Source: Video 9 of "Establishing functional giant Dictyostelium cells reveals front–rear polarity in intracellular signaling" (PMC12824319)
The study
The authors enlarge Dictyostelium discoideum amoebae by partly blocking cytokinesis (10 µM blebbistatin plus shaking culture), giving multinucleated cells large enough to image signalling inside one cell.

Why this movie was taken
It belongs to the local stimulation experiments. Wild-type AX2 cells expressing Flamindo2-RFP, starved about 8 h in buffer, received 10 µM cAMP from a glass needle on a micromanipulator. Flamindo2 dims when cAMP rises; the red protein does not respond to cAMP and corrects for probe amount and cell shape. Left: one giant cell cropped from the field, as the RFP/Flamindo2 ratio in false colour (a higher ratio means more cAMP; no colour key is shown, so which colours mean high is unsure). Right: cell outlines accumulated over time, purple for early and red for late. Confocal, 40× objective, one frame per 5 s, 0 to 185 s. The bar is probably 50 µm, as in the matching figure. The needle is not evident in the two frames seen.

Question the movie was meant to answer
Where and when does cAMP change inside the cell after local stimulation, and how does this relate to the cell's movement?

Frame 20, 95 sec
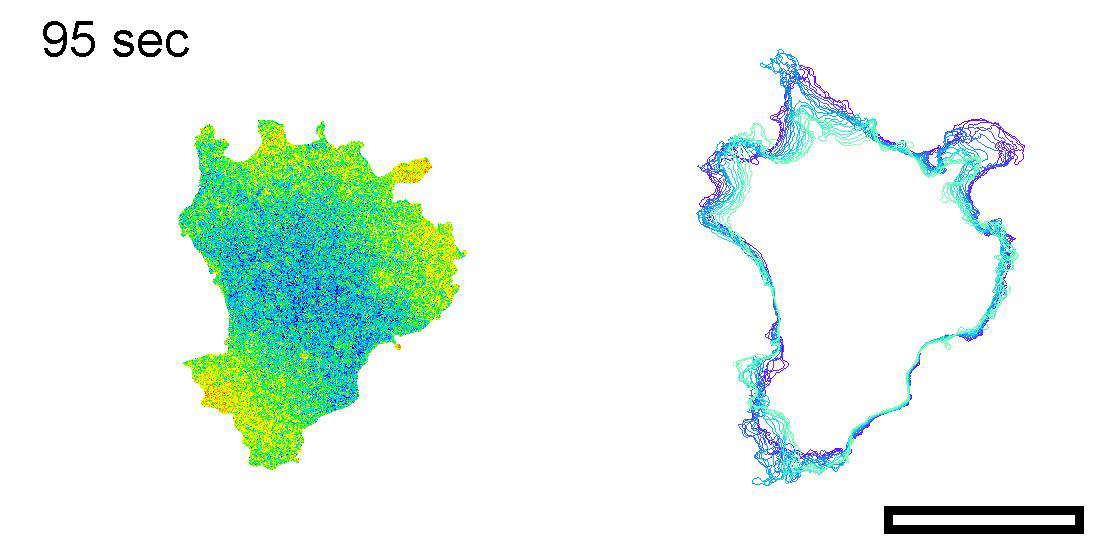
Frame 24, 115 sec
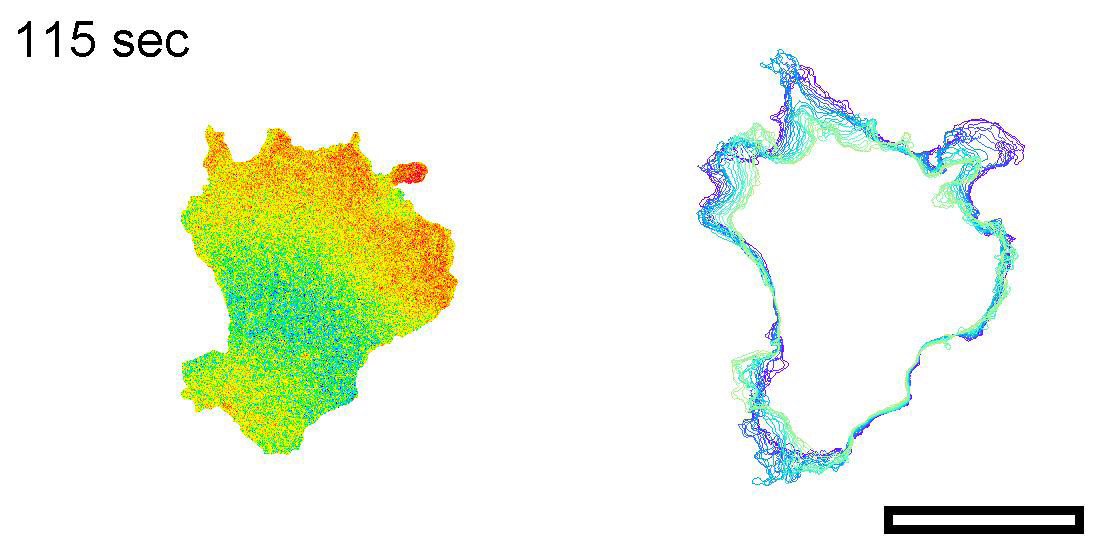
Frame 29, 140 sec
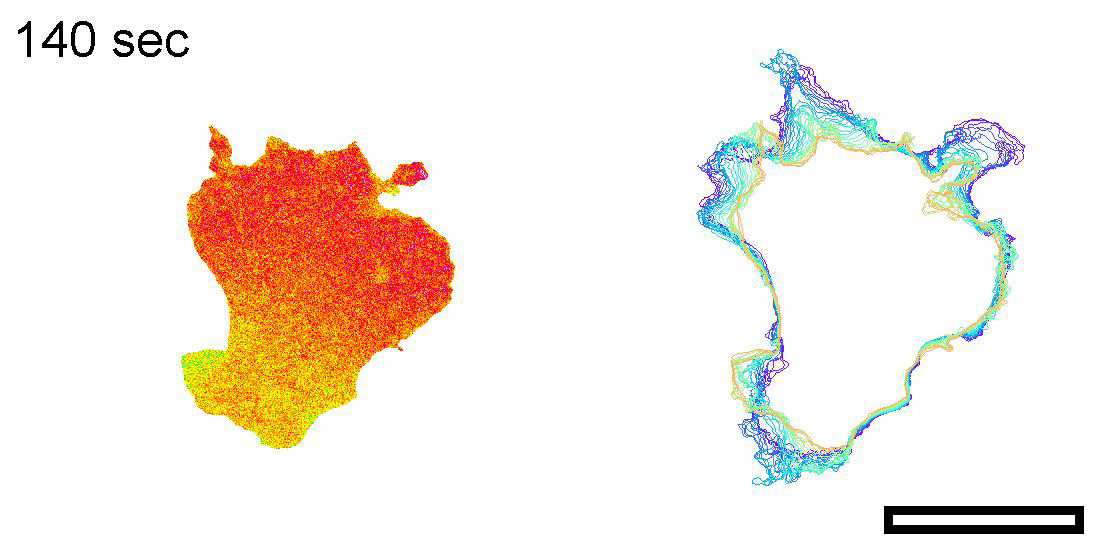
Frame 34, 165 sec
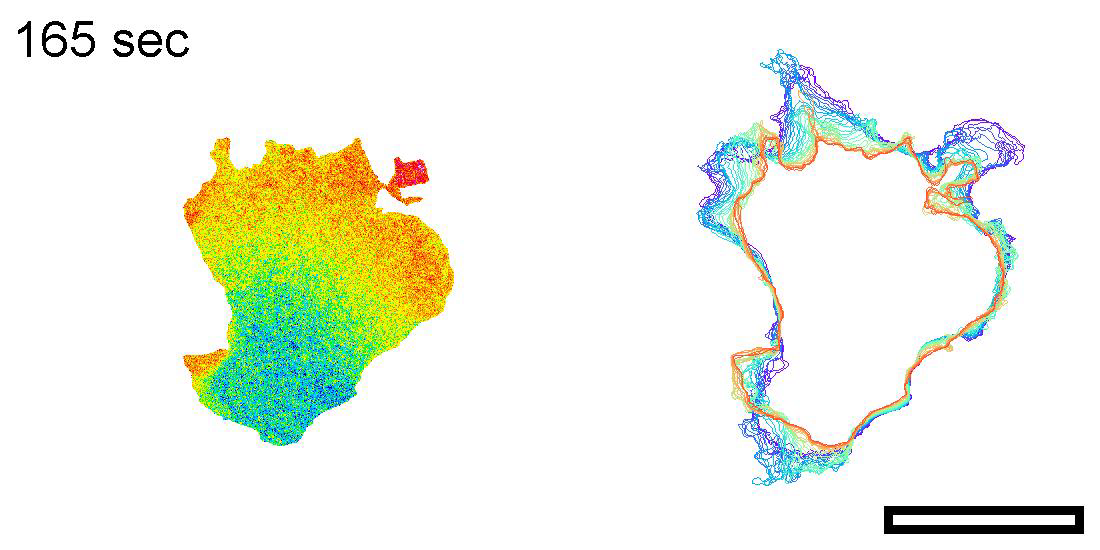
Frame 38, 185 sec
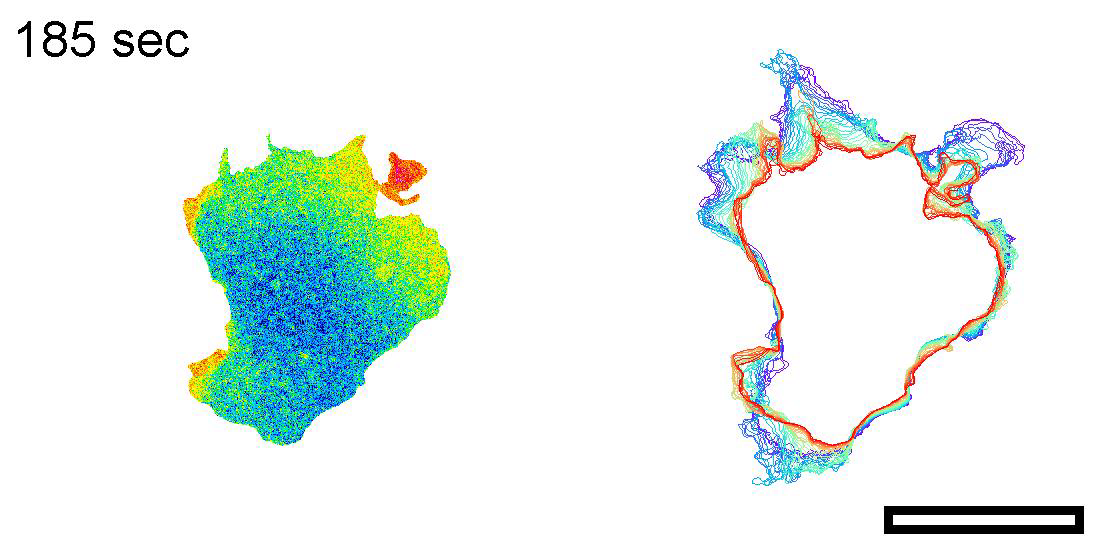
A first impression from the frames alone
The cAMP pulse enters and leaves the cell in opposite directions: last region on, first region off. Seen: the high readout spreads from the upper rim and flank to the lower lobe (about 85-135 s), but the low readout spreads back from the lower lobe (about 150-185 s). The flank and rim stay high several times longer than the lobe. A simple travelling pulse with fixed duration would clear first where it began. Inference: either pulse duration is set locally (stronger adaptation or RegA on the needle side), or a fixed source pattern is scaled up and down in time. In the second case threshold contours move out and back without any wave. The notes' speeds (about 2.2 and 2.4 µm/s) do not separate these cases.

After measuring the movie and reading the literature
CAMP pulse: last side on, first side off
In one giant amoeba the internal cAMP signal brightens from the top and clears from the bottom, an order the authors already report and plot in other cells; in the upper part of this one cell the colours fade by nearly the reverse path, so a travelling wave is not required there, but neither of the other two cells measured did this.

What counts against a new claim comes first. The order is already in the source paper, and the one extra feature I found holds in 1 of 3 cells.

The movie shows one giant amoeba passing through a single rise and fall of internal cAMP. I turned display colours into ordinal values and followed seven strips from the upper right rim to the lower lobe.

The main order is real. Half-rise moves from 105 s at the top to about 123 s low in the cell; half-fall runs back from 155 s at the lobe to 179 s at the top. The high state lasts 73 s at the top and 35 s at the lobe, about twofold. A second rendering of the same cell agrees. Two corrections: the lobe starts a small shoulder near 40 s, so the centre and waist are last on; and all strips peak within one frame.

The first reader offered local duration or a fixed pattern scaled in time. SVD cannot decide, since an artificial travelling pulse is itself 99% rank one. Comparing rise and fall at matched levels says more. In the upper strips the differences are -0.011 to +0.028 across five axis angles, against -0.35 to -0.61 for an artificial travelling pulse. One time course with a saturating readout fits those strips well. The lower strips depart strongly, up to +0.52, so a separate early response and faster shut-off are needed there.

This is weaker than it looks. In the second rendering the loops spread to +0.072, and by hue the centre sits higher on the rise than on the fall at low levels. A graded local duration remains possible. Both other cells measured show clear hysteresis; one has a clipped display. Fixed source, saturation and local shut-off are untested.

The paper reports rise from the front and fall from the rear, tabulates six cells, and says for this experiment that rise can start at either end while fall starts from one. Fig. 4b circles these regions, and Supplementary Fig. 9 plots a narrow rear pulse within a wide front pulse. Supplementary Fig. 10 plots the exception. One tension remains: the end that clears first here lies in the direction of movement (Fig. 4c), though the text calls it rear. The needle is at lower left while the main rise starts opposite, together with other cells on that side, so a natural relay wave may be the trigger; that is inference.

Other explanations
1. Local pulse duration everywhere (faster degradation, adaptation or export toward the lower end), about 30%. For: lower strips clear fastest; the paper tabulates steeper rear decay in its cells; a graded width about a common peak would also nearly retrace (inference). Against: a simple one-parameter width change fits the upper strips less well, 0.028, 0.069, 0.110, against 0.016 overall for the saturating static model; that version was restrictive, so this rival is not excluded.
2. Two literal waves as in the paper, about 10%. For: repeated order in its cells; Videos 3 and 4 show hysteresis. Against here: simultaneous peaks, near-retracing in the upper strips.
3. Ordinary travelling pulse of fixed duration, under 5%. Against: half-fall runs opposite to half-rise.
4. Passive linear spread from a rim source with uniform loss, under 5%: would delay both rise and fall at the far end (inference); the far end falls first.
5. Display, neighbour or shape artefact as cause of the main order, about 5%. For: colour-range limits, overlapping neighbours. Against: same order in a second rendering.
Cause of the pulse: the needle tip is to the lower left and the main rise is on the opposite side; other cells toward the top and right brighten at about 115-125 s while those nearest the needle stay flat by eye. A natural relay wave from the far side is plausible, untested.

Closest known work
PMC12824319 (source, opened, passages plus discussion): same cell, same order, and wider front / narrower rear pulses in other cells. Left as new: only the retracing test in the upper part of one cell. Seen only as search openings, not opened: PMC4069001 (Flamindo2 sensor), PMC5445419 (adenylyl cyclase mRNA at the cell posterior), PMC11988041 (Dictyostelium phosphodiesterases), PMC5391016 (phosphodiesterases and cAMP nanodomains), PMC6478855 and PMC6345914 (cAMP waves between cells). Five searches showed no other within-cell report of opposite on and off order in Dictyostelium; this is an open-literature search only.

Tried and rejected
SVD variance share as a wave test: an artificial travelling pulse scores 99%, the data 96%. Linear rank-one: poorer in the upper strips (0.049 against 0.016). Whole-cell static model: misfits (0.052 overall, 0.061 in the last four strips). Fixed-duration travelling pulse: wrong fall order. One-parameter duration model: weaker, not excluded. Retracing as a general rule: failed, Video 4 -0.13 to -0.69 and Video 3 -0.11 to -0.42 (Video 3 is clipped). My first wording 'retraces exactly' was too strong and is withdrawn. Raw channels and needle controls not available.

